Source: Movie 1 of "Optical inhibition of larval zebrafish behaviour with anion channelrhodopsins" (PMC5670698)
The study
The authors make transgenic zebrafish carrying GtACR1 or GtACR2, light-gated anion channels from the alga Guillardia theta, tagged with eYFP. They test what light does to behaviour and neural activity in fish expressing them, using non-expressing siblings as controls.

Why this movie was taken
It is an example of the behaviour assay. Embryos about 24 h old, genotype GAL4s1020t, UAS:GtACR1, express the channel in spinal neurons. At this age zebrafish make spontaneous coiling movements that depend on spinal neurons. A single greyscale transmitted-light view from a stereomicroscope shows about 15 embryos, each still inside its round chorion; no fluorescence is shown. Green light (LED peak 525 nm, 10 µW/mm2) is given for part of the movie, marked by a green dot at the bottom left. In the methods, recordings last 45 s with light from 15 to 30 s; the file itself has no printed clock. Scale not given.

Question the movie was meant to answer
How much do the embryos move before, during and after the green light, and does this differ between embryos?

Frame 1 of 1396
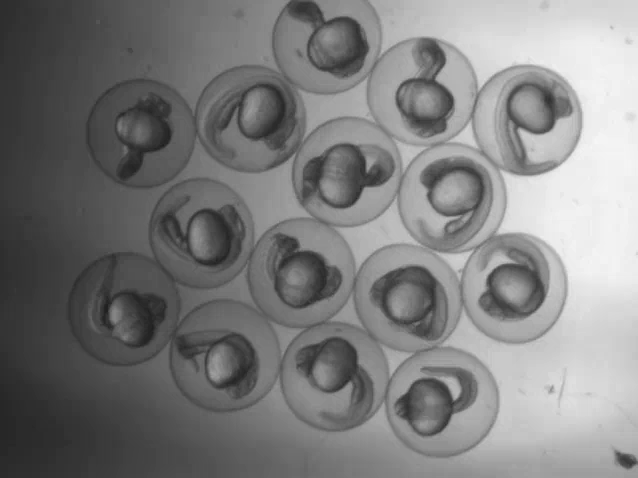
Fifteen embryos, each about a day old, lie in their chorions, the body curved around a dense yolk ball and the yolk extension and tail free to bend within the fluid-filled space. At this stage a young spinal circuit drives the trunk muscles. In earlier work on zebrafish, pacemaker-like interneurons and motor neurons, coupled largely by gap junctions, fire periodic bursts that contract one side of the trunk and throw the tail into a coil, without needing input from the brain.

The experiment tests whether this rhythm survives when green light opens GtACR1 in spinal neurons. The channel passes chloride, so it should clamp the membrane near the chloride reversal potential and shunt the pacemaker currents. Young neurons often hold high internal chloride, however, so opening could first depolarise them and trigger a contraction. Embryos lacking the channel, if any are in this group, should keep coiling.

The light is off now, with no indicator showing, so this is the baseline state. Tails range from loosely wrapped around the yolk to sharply folded, as in the embryo whose tail loops back beside its yolk. Some may be caught mid-coil, but differing orientation gives similar shapes, and one frame cannot show who is moving.

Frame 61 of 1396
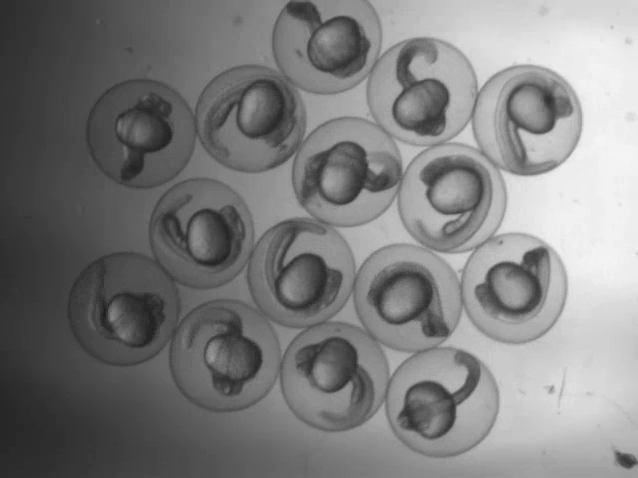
The spinal rhythm is running in the dark: before any green light, about eight of the fifteen embryos coil or finish a coil within roughly two seconds, if the file spans the 45 s protocol. Most move at different moments, so each embryo probably follows its own spinal pacemaker rather than a shared trigger.

The contractions are brief. In the upper embryo, between the uppermost and far-right ones, the tail sweeps out and the whole body turns within about a third of a second, then the tail settles more slowly into a hook. The upper-central embryo flicks and largely regains its posture, while two embryos nearer the lower edge coil later and end in new orientations. This fits a short motor burst followed by passive relaxation, with trunk bending rolling the yolk and body inside the chorion.

The other seven barely move. In earlier work coils at this age often came seconds apart, so this short silence does not show that their circuits are inactive.

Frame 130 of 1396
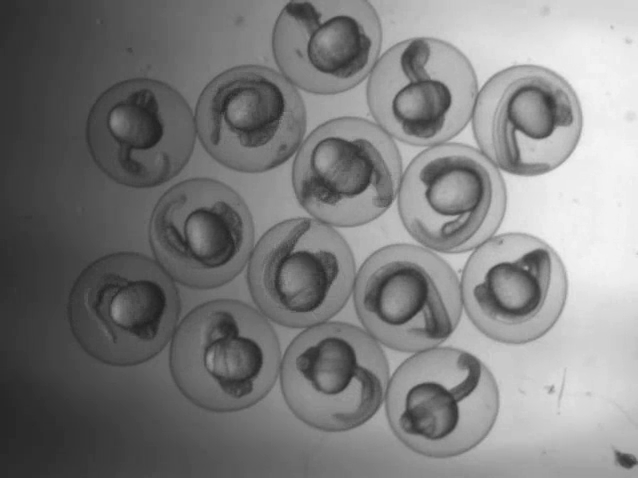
The spinal rhythm continues in the dark, and some circuits now fire repeatedly. Over roughly 2.3 seconds about eight embryos coil. The one next to the upper-left embryo folds its tail tightly against the yolk, opens into a hook, holds still, then coils again about two seconds after its first fold, and the lower embryo at the left edge also moves twice, about 1.7 seconds apart. In earlier work, paired coils often alternated sides through reciprocal activity in the two half-cords; the sides cannot be read reliably here. The far-right embryo gives a quick tail flick, folding the tip toward its yolk within about a fifth of a second.

The upper-central embryo and the central one below it stay motionless for most of the interval, then bend abruptly together near its end, so a pause need not mean a silenced circuit. Their near-coincidence with other coils could reflect disturbance through touching chorions, but other adjacent embryos stay still, so chance is probably enough. The tail of the upper embryo only drifts, probably by passive relaxation.

With no light yet, these differences in rate cannot reveal which embryos carry GtACR1.

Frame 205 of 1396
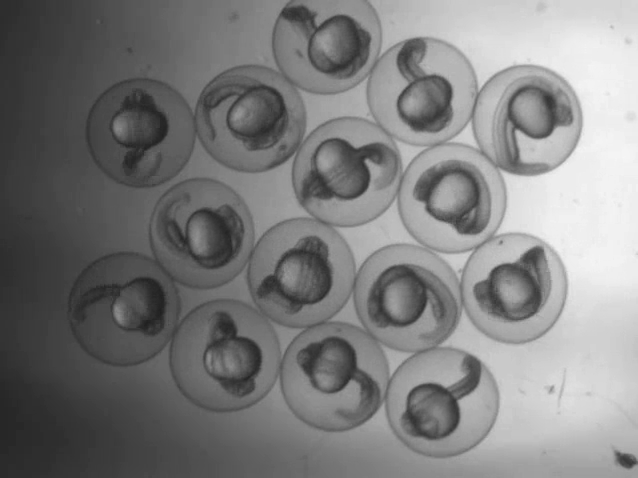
The spinal rhythm keeps running in the dark: over roughly 2.5 seconds six embryos coil at staggered moments, and three more that do not touch (the upper-left, right-edge and lower left-edge ones) start almost together as the interval ends. The uppermost embryo wraps its tail fully around the yolk and is back near its starting hook within about a second, as expected if a brief motor burst ends and the trunk recoils. The embryo just right of centre bends after a long quiet stretch, tightens until its tail overlies the yolk, and has only begun to loosen. Its burst may have lasted longer, or its tail may be relaxing slowly against the chorion.

The central embryo coils early, reopens and rests, then bends again and turns its body, so its circuit recovers within about two seconds. The upper-central embryo only uncoils from its earlier bend.

About five embryos remain nearly still, including the far-right one, even as its neighbour coils, which argues against strong mechanical triggering through touching chorions. Baseline activity therefore differs widely between embryos, so each is best compared with itself once the light comes on.

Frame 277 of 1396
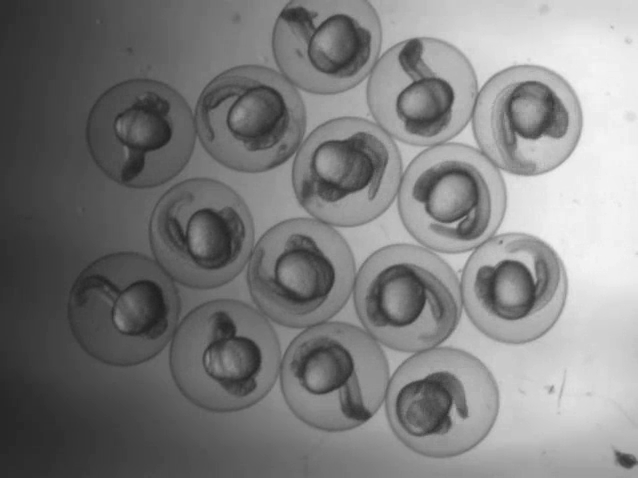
The spinal rhythm persists in the dark, with no indicator yet. Six embryos are coiling within the first 0.6 seconds, three of them already under way as the interval opens; then no embryo starts a coil for about 1.4 seconds, until the upper-central, lowest and far-right ones bend at the end. With independent pacemakers, such clusters and lulls can arise by chance.

The lowest embryo shows a full cycle: it rests, throws its tail outward while its body rolls, relaxes into a hook, then coils again about 1.6 seconds later. Its circuit is therefore ready to fire again soon after the trunk muscles relax. The lower embryo at the left edge folds and reopens within about 0.8 seconds. The embryo right of centre, previously held tight, opens within 0.4 seconds and then stays loosely hooked, so its burst has probably ended and persistent slow relaxation looks less likely.

The far-right embryo, still through the previous interval, rolls and repositions its tail, so that silence was only a pause. Eight embryos start no coil.

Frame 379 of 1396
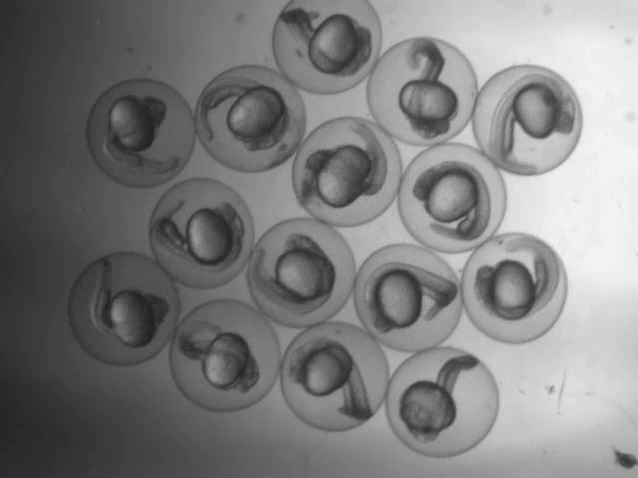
The spinal rhythm is still running in the dark, with no light indicator, and over roughly 3.3 seconds about eight embryos coil or finish a coil. The embryo between the uppermost and far-right ones bends and turns its body within about half a second, then uncoils over the next second and stays quiet. The upper-left embryo folds, reopens and rests before rolling with its tail swept along the chorion, while the embryo at lower right of centre bends repeatedly.

The upper-central embryo rolls early and then keeps its tail looped for about two seconds before moving again. That still posture more likely reflects rest in a new orientation than continuous contraction, though muscle tone cannot be seen.

Several embryos move together near the end, including some that do not touch. Chance alignment of independent pacemakers could produce this, so synchrony after light onset will need to be tighter and broader to suggest a light-evoked contraction. Six embryos remain nearly still, leaving little activity in them for the light to suppress.

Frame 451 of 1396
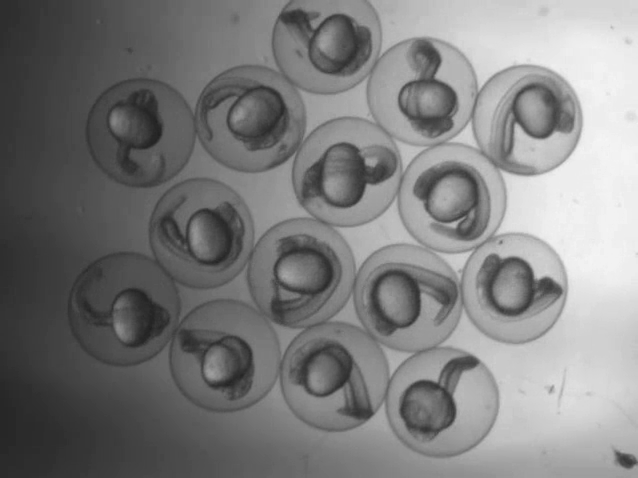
The spinal rhythm is still free-running in the dark, with no indicator yet, although on the protocol's timing the light is due about now. Four embryos only finish coils already under way: the upper-left, upper-central, lower left-edge and neighbouring lower embryos settle into hooks and then stay still, as expected once a brief motor burst ends.

Three touching embryos then start new coils in turn. The one at lower right of centre folds its tail and returns almost exactly to its resting posture within about a second. The central embryo follows and rolls into a new orientation, and the embryo to the right swings its body round last. Contact might have helped trigger the later two, but other embryos touching the first stay motionless, so chance remains sufficient.

Eight embryos barely move, and by the end the whole group is nearly still. Such lulls occur without light, so suppression by GtACR1 must outlast them to be convincing.

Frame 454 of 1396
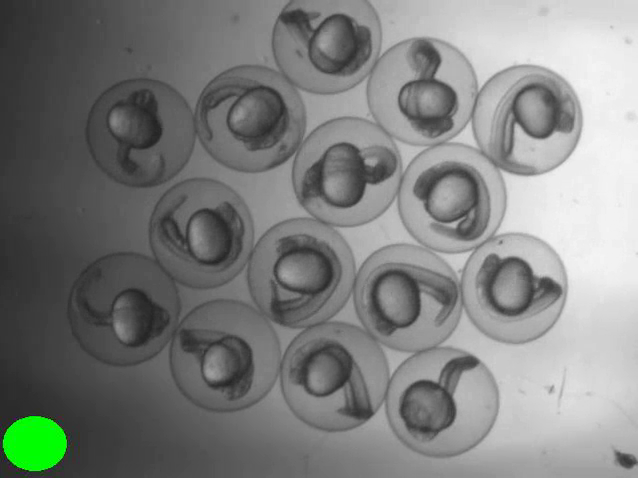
Green light has now come on, so in any embryo carrying GtACR1 the channels in spinal neurons have probably begun to open, but no embryo has visibly responded. The indicator appears within the last three frames, about a tenth of a second on the protocol's timing, and all fifteen embryos keep the postures they held in the dark.

In other preparations GtACR1 opens within milliseconds of bright light, so chloride conductance should already be rising. If high internal chloride let that current depolarise young motor neurons to threshold, spikes would still have to activate trunk muscle and bend the tail, which could take longer than the few hundredths of a second seen so far. A light-evoked twitch therefore remains possible.

The stillness cannot yet be credited to shunting either, because the group was already in a lull when the light arrived. The next second or so should be more telling.

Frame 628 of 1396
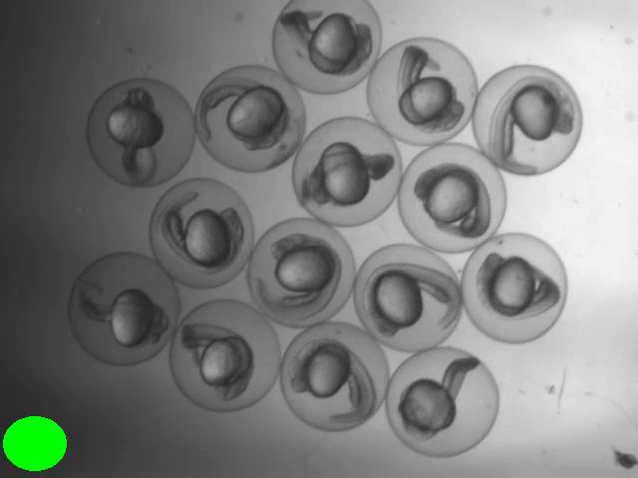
The spinal rhythm has stopped driving coils across the group: for about the last three of these 5.8 seconds of green light, all fifteen embryos hold nearly fixed postures, outlasting the longest dark lull of about 1.4 seconds. GtACR1 shunting of spinal neurons is now the likelier explanation. Embryos that were already quiet add little to this evidence.

Silence was preceded by a burst. About a quarter of a second after light onset the upper embryo and the middle one of the bottom row bend; by about 0.6 seconds the upper-central, right-of-centre, mid-left, central and, weakly, far-right embryos have followed. Two more shift slightly within the first second, and the upper embryo bends a second time. These seven starts in about half a second, out of a near-still group and in embryos that mostly do not touch, slightly exceed the densest dark cluster of six. They fit a light-evoked contraction, with chloride probably leaving immature neurons before shunting or inactivation takes over. In earlier work on this driver line GtACR activation likewise evoked occasional movements in the first 1-2 seconds, and made some motor neurons spike briefly when chloride was set high (PMC7170653). Chance is not excluded.

The upper-left and lower left-edge tails only settle slowly, as in passive relaxation.

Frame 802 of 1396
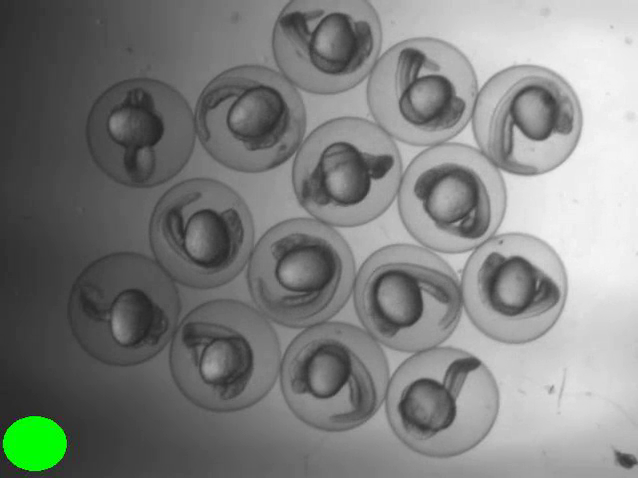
The spinal circuits remain silent under continued green light: none of the fifteen embryos coils during another 5.8 seconds or so, and every tail and body holds its posture apart from a very slow settling. The group has now been still for over eight seconds, whereas several embryos coiled every two to three seconds in the dark, so a chance lull is very unlikely.

Sustained GtACR1 conductance could hold the membrane near the chloride reversal potential and shunt pacemaker currents. If that potential is depolarised, sodium channels could stay inactivated, blocking spikes too. The steady postures favour resting muscle over renewed bursts, and any fading of the photocurrent has not let the rhythm escape.

The absence of an embryo that keeps coiling could mean all of them carry the channel. A native route exists too: light alone reduces coiling in opsin-negative embryos, though significantly less than in opsin-expressing ones (PMC7170653). In the same paper's movie of embryos without GtACR1, twelve of fifteen still coil during the same light, with starts falling from about 25 to 13 in 15 seconds. A native response may therefore contribute but cannot account for complete silence.

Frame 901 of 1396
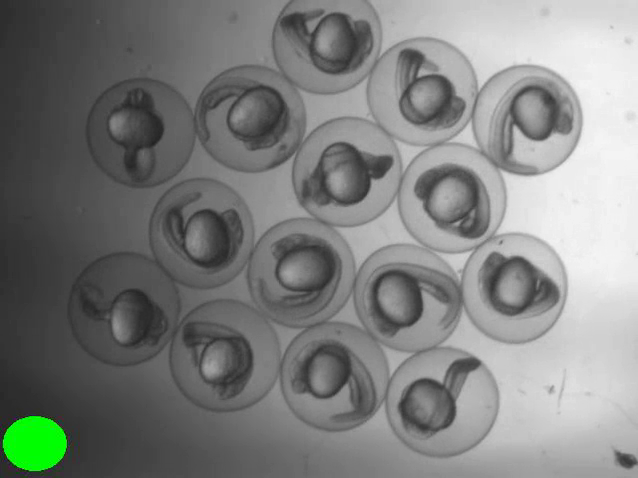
The spinal circuits stay silent for another 3.3 seconds or so: none of the fifteen embryos twitches or coils, and even the loosely hooked tails keep their bend, settling only very slowly. The stillness has now lasted about twelve seconds under continuous green light, so whatever blocks the rhythm shows no sign of weakening. If GtACR1 is responsible, enough channels are still conducting to keep pacemaker and motor neurons from firing in bursts.

Embryos without the channel do not fall silent like this in the same paper's control movie, so the native light response is a poor sole explanation. Stillness cannot show, however, whether the neurons are held near rest or held depolarised and inactivated. Light-off is due about now on the protocol's timing. In other preparations GtACR1 closes with half-lives of roughly 30 and 165 milliseconds (PMC8121809), so a prompt return of coiling, perhaps with a synchronous rebound, would show that the block is reversible and that the circuit and muscle remain intact.

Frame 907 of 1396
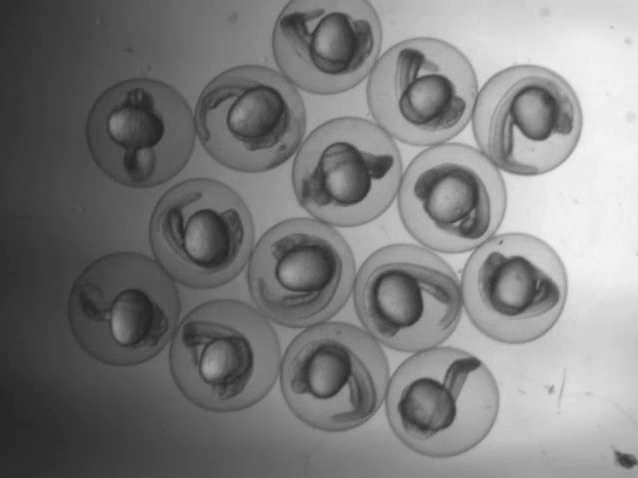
The green light has just gone off, so GtACR1 channels in any spinal neurons carrying them have probably begun to close, but no circuit has yet restarted its rhythm. The indicator disappears within the last three frames, about a tenth of a second on the protocol's timing, and all fifteen embryos hold the tail bends and body positions they kept under light.

This stillness is too brief to show that the block persists. The remaining chloride conductance must decay, any inactivated sodium channels must recover, and a pacemaker burst must then build up and contract trunk muscle before a tail can move.

The coming second or two is therefore informative. Coils starting together in embryos that do not touch would suggest release from a shared block, whereas a slow, scattered return would fit gradual recovery, including fading of any native light response. Timing alone would not prove either route.

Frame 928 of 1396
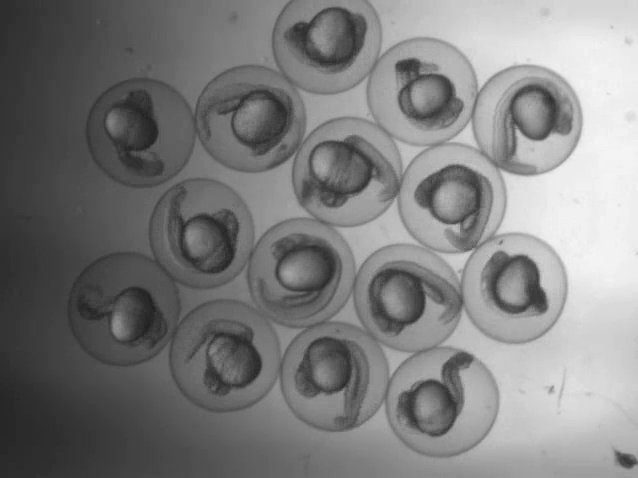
The spinal circuits have restarted almost together. All fifteen embryos stay still for about a third of a second after light-off, then three that do not touch (the upper-central first, then the uppermost and the lower one beside the left edge) bend or roll. Nine more start within the following 0.2 seconds, and the far-right and lower left-edge ones then begin to twitch, so fourteen are moving about 0.8 seconds after light-off, including several that were quiet in the dark. Only the central embryo has not yet moved.

This onset is far tighter and broader than any dark cluster, so chance and contact are poor explanations. A shared release fits better: as GtACR1 closes, the shunt lifts, and pacemaker neurons probably depolarise on rested sodium current, producing a rebound burst. In earlier work a persistent sodium current drives this pacemaker (PMC3525839), and a synchronised restart followed optogenetic silencing in this driver line (PMC7170653). The block was therefore reversible, and muscle was intact throughout.

In the same paper's movie of embryos without GtACR1, only two start coils in the matching 0.7 seconds, so light-off alone does not produce such a volley.

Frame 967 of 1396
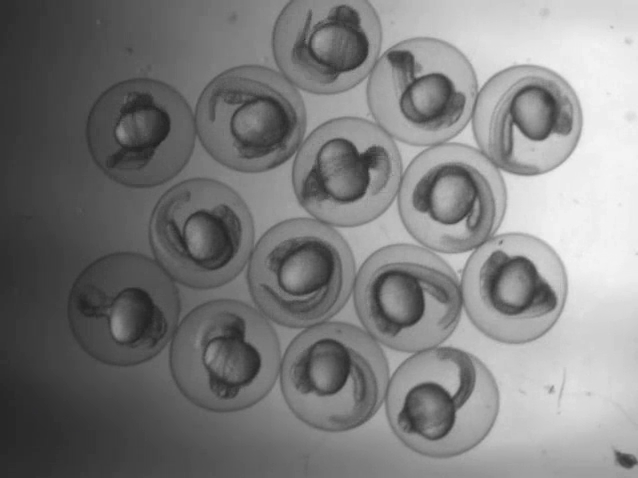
The spinal circuits complete their shared restart and begin second bursts, now about two seconds after light-off. The central embryo, the last to start, bends about a second after light-off, so all fifteen have now joined the wave; it wraps its tail under the yolk, then unwinds. The lowest embryo swings its tail out into an open curve, and the mid-left one folds and reopens. The far-right embryo gives only a small twist of the body. Most then hold still, as expected when a motor burst ends and the trunk recoils.

Near the end, the uppermost, upper-left and upper-central embryos roll and reposition their tails again within about a fifth of a second of one another, while most others rest. Each had begun its first burst 1.3 to 1.7 seconds earlier, so these circuits have recovered enough to fire again at an interval some also showed in the dark. These embryos do not touch, so the near-coincidence may mean that the restart set several pacemakers to a similar phase, though three is few enough for chance. There is no visible lasting impairment.

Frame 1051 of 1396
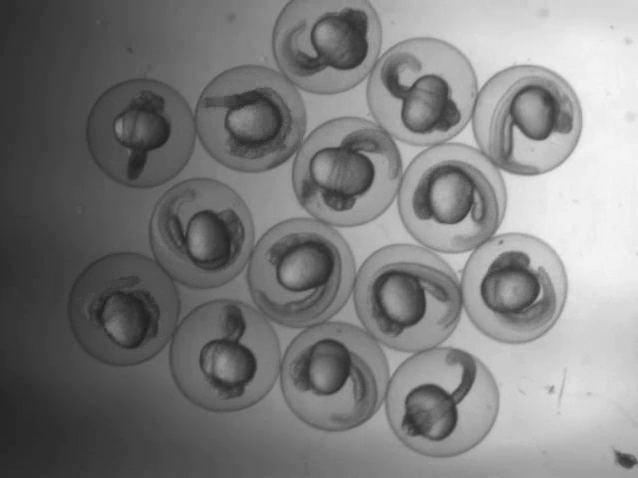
The spinal circuits fire a second, looser wave before their rhythms spread apart, and the interval ends about 4.9 seconds after light-off. Within the first half second five embryos (the upper, right-edge, lower left-edge, lower-right-of-centre and lower ones) start coils, directly after the three that began just before. Eight starts in 0.7 seconds exceed the densest dark cluster of six. The restart probably set many pacemakers to a similar phase, which differences in their own periods then blur.

The remaining coils are staggered. Over these 2.8 seconds eight embryos start about eleven coils, somewhat above the dark pace. The embryo right of centre rests, folds its tail and regains its posture within about 0.9 seconds, as in a brief motor burst followed by recoil. The upper-central one bends its tail tightly, then sweeps it out as its body rolls, and bends again. The upper embryo swings its tail out as its body rolls, then eases into a hook, probably by passive relaxation. Chloride loading during the long GtACR1 opening has therefore caused no obvious loss of excitability.

The far-right embryo stays still even as neighbours move, and the lowest and mid-left ones now rest, so the raised activity is uneven across embryos.

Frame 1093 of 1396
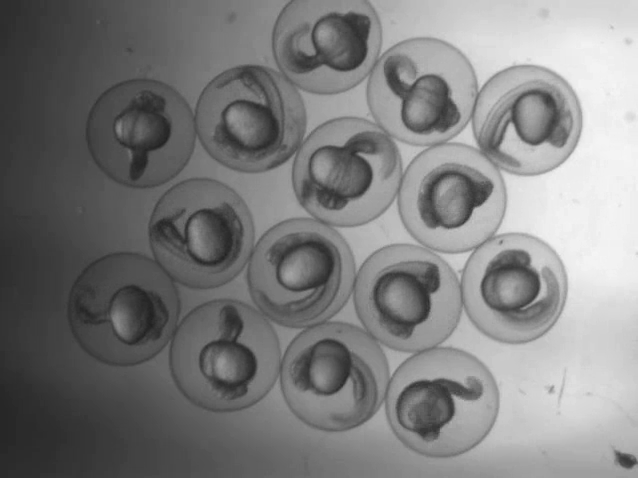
The spinal rhythm goes on more independently in each embryo about six seconds after light-off. Over these 1.4 seconds about seven embryos coil or finish a coil, while eight hold still. The far-right embryo, nearly motionless since its small twist in the restart, now folds its tail within about a quarter second and reopens more slowly, as in a brief motor burst followed by recoil. Its circuit had already fired weakly at the restart, so it was probably pausing, as it did in the dark, and not silenced.

The embryo next to the upper-left one folds its tail tightly early on and reopens with its body turned. The mid-left embryo pulls its tail tight and then partly uncoils, while the lower left-edge one unwinds from an earlier bend. Late on, the embryos right of centre and at lower right of centre, which touch, bend almost together, and the lowest one bends and rolls soon after. Contact might have helped, but a neighbour touching the first two stays still, so chance remains enough. This local cluster lacks the breadth of the light-off rebound.

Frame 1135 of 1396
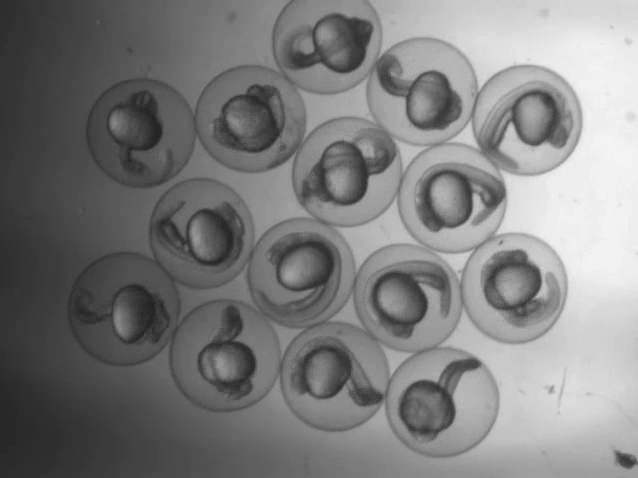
The spinal rhythm is vigorous about 7.7 seconds after light-off: in 1.4 seconds about seven embryos start or complete a coil, two only uncoil and six hold still. This is at least the baseline pace, so the circuits show no sign of lasting suppression, although so short a sample could overstate the rate.

The onsets are spread out. The embryo between the uppermost and far-right ones bends within a quarter second and regains its hook over the next half second or so. The upper-left, bottom-row and upper-central embryos follow at different times, and the one next to the upper-left embryo folds only at the end. Independent pacemakers explain this best.

The two touching embryos that bent almost together now separate: the one at lower right of centre opens within half a second, while the one right of centre stays folded for about 0.7 seconds before releasing. Their motor bursts probably ended independently, or one tail was held longer against its chorion, so shared drive looks unlikely.

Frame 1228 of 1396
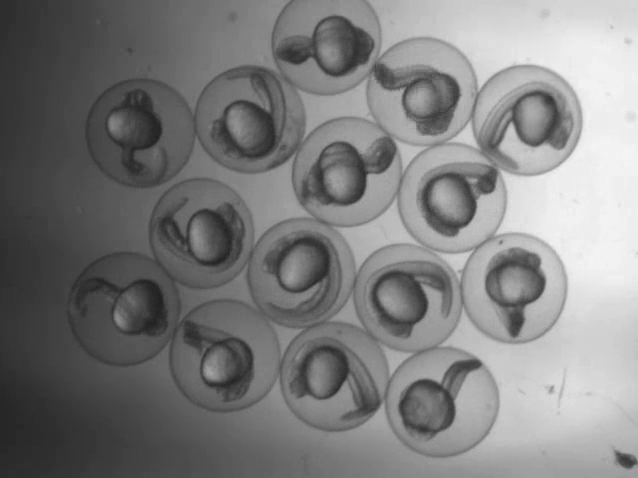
The spinal rhythm continues near its dark pace more than ten seconds after light-off. Over about three seconds eight embryos start a bend or coil, one only uncoils and six stay still, which weakens the worry that the previous short sample overstated recovery.

Activity comes as one cluster and then scattered coils. Within the first half second, the central embryo, the one at the right edge and three along the lower left bend; most then recoil or settle over the next second. After a lull of about 1.2 seconds the upper-central embryo folds its tail against the yolk and reopens, and the embryo right of centre, having rested for about two seconds, folds tightly. It is reopening as the upper embryo starts to bend and roll; the uppermost one stays still. Touching chorions might spread some movements, but the embryo at lower right of centre touches several movers and stays still. Independent pacemakers remain sufficient, as similar clusters occurred before light.

The right-edge embryo keeps its new posture after coiling, probably resting where its body roll left it. Chloride gradients and muscle have evidently recovered enough for repeated bursts.

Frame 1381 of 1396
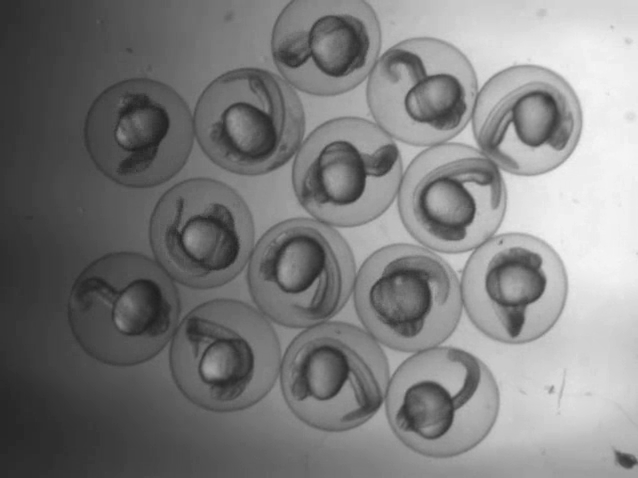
The spinal rhythm still runs almost sixteen seconds after light-off, so recovery has lasted about as long as the light did. Over about five seconds eight embryos start a coil, one finishes a coil already begun and six stay almost still. That is well below the pace soon after light-off and close to the quietest five seconds of the dark, so the raised rate after the light was transient.

The upper-central embryo folds its tail onto the yolk and is back in its hook within about a second, as in a short burst and recoil. The embryo right of centre reopens, folds again and then rests. The lowest embryo swings its tail over more slowly, taking about a second. After it, no embryo starts a coil for about 2.3 seconds, a longer gap than any in the dark; then the uppermost and lower-right-of-centre embryos coil, and the mid-left and upper-left ones follow, mostly without touching each other, as independent pacemakers would allow.

Across the movie, embryos differ in dark activity but share silence under light and a rebound after it. This fits reversible GtACR1 block, since embryos without the channel in the same paper's control movie keep coiling in the light and show no volley when it ends.

